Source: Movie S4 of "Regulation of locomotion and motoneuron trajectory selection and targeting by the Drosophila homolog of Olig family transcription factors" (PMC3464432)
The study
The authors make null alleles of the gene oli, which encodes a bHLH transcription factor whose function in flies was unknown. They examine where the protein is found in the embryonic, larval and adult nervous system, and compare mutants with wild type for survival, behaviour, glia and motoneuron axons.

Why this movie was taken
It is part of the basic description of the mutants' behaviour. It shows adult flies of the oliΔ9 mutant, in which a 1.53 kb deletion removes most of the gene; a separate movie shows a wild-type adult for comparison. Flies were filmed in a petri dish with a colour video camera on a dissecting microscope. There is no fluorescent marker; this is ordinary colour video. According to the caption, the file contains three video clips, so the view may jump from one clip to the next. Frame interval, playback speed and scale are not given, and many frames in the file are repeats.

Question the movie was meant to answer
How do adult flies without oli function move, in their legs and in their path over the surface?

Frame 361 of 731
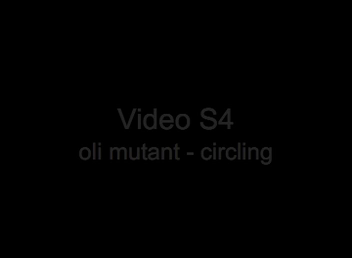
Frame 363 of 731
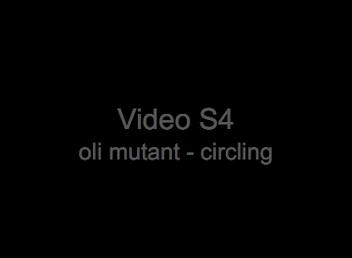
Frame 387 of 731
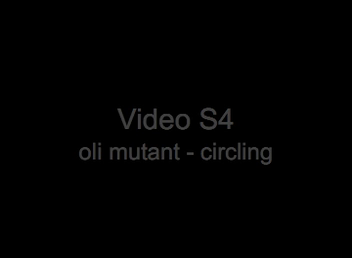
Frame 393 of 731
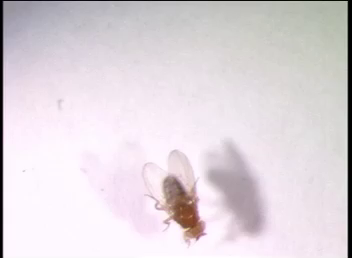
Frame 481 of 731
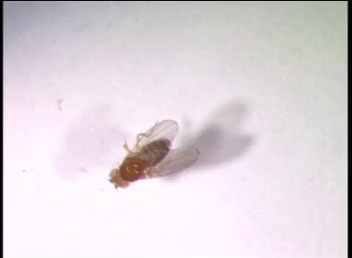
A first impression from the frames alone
The circling fly orbits sideways, head outward and tail toward the centre, pivoting around a point behind its rear. In frames 393, 408, 428, 448, 467 and 481 the head points outward from the centre of the loop and the abdomen points inward. The thorax traces a wide loop, while the abdomen tip traces one of very roughly half that radius. Travel is therefore nearly at right angles to the heading (by eye roughly 75-85 degrees to its left across most sampled pairs). The notes report sideways slip, but not this geometry. A fly walking forward along a curve would face along the loop. The slip direction rotates with the body through about three-quarters of a circle, so a fixed tilt, gravity or light direction explains it poorly. Inference: the legs produce a large sideways force ahead of the rear, from inner legs pulling, outer legs pushing, or hind legs acting as a loose pivot. A normal fly may sidestep when turning, so how unusual this is depends on controls.

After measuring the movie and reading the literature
Circling mutant fly drifts sideways, head outward
One fly lacking the gene oli circled mostly sideways with its head toward the outside of the loop; a normal fly also swung sideways about a point behind its thorax in all four turns that could be measured, so only the length of the mutant's turn, and perhaps some extra sideways drift, stands out.

The test that would settle this, a normal fly in an equally tight and long turn, cannot be run: the single control movie holds only four measurable turns of 20-33 degrees. One mutant fly circles, in one of three clips. Leg forces are untested.

What is seen: the circling oliΔ9 fly travels largely sideways. Over frames 393-481 it turned 263 degrees left. The abdomen tip's loop had 0.55 times the thorax's radius, and the head pointed outward, swung about 24 degrees from radial. Net travel was 70 degrees left of heading, above 60 degrees in 8 of 11 separate windows. The rotation centre was behind the thorax in 11 of 11 windows and beyond the tail in 9 of 11, typically 0.85 body lengths back and 0.32 to the left. The tail itself moved, so it is not a fixed pivot.

The wild-type fly weakens the reading that this geometry is abnormal. Its centre lay behind the thorax in 4 of 4 turns: 0.96 body lengths back in a walking turn with 33 degrees of slip, and 0.41-0.61 in three spot turns with 83-119 degrees of slip. These spot turns also have as little forward travel as the mutant. What separates the mutant is how long the turn lasts.

Some measurements go against calling it all normal. The mutant's sidestep correlates with yaw at only 0.56, against 0.98-0.99 in the wild-type bouts. In a few windows it slides sideways while hardly turning, and its centre is farther back than in three of the four wild-type turns. Extra sideways drift therefore remains possible. Body-aligned views show right, outer legs often stretched sideways but changing position, with left legs mostly hidden; this was judged by eye.

The staggering mutant turned slowly right, with its centre behind the thorax in 6 of 6 clear windows but slip above 60 degrees in only one.

The paper reports circling, wobbling and uncoordinated legs, and leg prints with shuffling and often a dragging leg. No body-axis geometry appeared in the passages read. The nearest work describes sideways angles, rotation around the hind legs and drug-induced circling in flies; others report crab-walking in high-yaw, slow turns and rotation coupled to sidestepping.

Conclusion: a real measurement of a reported phenotype, most likely (about 70%, inferred) normal turning geometry that persists too long. Eye colour, and so perhaps genetic background, differs between the flies. Several background-matched flies filmed from below would test the cause.

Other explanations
1. Abnormal lateral drive beyond normal turning, for example uneven left-right legs (about 25%). FOR: the loose coupling and the side-drift windows above; right (outer) middle and hind legs are stretched sideways in most body-aligned frames while left legs are mostly hidden (by eye, not counted); leg prints show shuffling and often a dragging leg. AGAINST: rearward centre in 4 of 4 wild-type turns; right legs change position between frames, so no clearly dead leg; one fly.
2. Hind leg or rear as a fixed pivot. AGAINST: the tail circles at 0.54 L and the centre is 0.32 L to the side. Rejected as fixed; a repeatedly re-planted inner hind leg is untested, and prolonged inner-back-leg stance is known in some normal turns.
3. Tilt, light or camera drift (about 2%). AGAINST: slip rotates with the body through 263 deg; the background speck stays put by eye.
4. Genetic background or vision. Mutant eyes look paler than the red wild-type eyes. Cannot be separated; it could explain the persistence.
5. Tracking artefact. Rejected: overlays fit, noise tiny; moving the reference point shifts the centre only as expected.

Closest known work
Nearest: PMC3797839 (opened, passages). Untreated, alcohol- and cocaine-treated flies: the angle between travel and facing is small when intact, much larger with cocaine, which includes a circling stage; rotation around the hind legs has about 90 deg misalignment and a centre about half a body length from the fly's centre. Same: large sideways angle, rearward centre, circling. Differs: drugs, not oli; that hind-leg mode is on relatively straight paths.
PMC6598772 (opened, passages): crab-walking mainly in high-yaw turns at slow to moderate speed; normal flies.
PMC12279373 (opened, passages): steering flies rotate while stepping sideways; strong correlation; some turns pivot on the inner back leg.
PMC12778575 (opened, passages): pivots and swerves; rotational and lateral velocity highly correlated.
PMC4897781 (opened, passages): circling and pivoting in the normal repertoire.
PMC4525104 (opened): hemilineage activation can give sideways walking; less direct.
Left as new: only the measured geometry in one oliΔ9 fly.

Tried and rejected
Fixed pivot: rejected. Rearward centre as unusual: rejected, present in 4 of 4 wild-type turns. Constant 75-85 deg slip: rejected, it fluctuates and later falls to about 40 deg. My earlier contrast of tenfold lower forward drive per turn: withdrawn, because three of four wild-type turns have equally little forward travel; the 3.5 L figure averages over mostly straight walking. Environmental slip: rejected. Leg stepping: tried, foot contact unresolved. Staggering clip: indicative only. Wobbling clip: masks merge with shadow. Matched wild-type circling: not available.

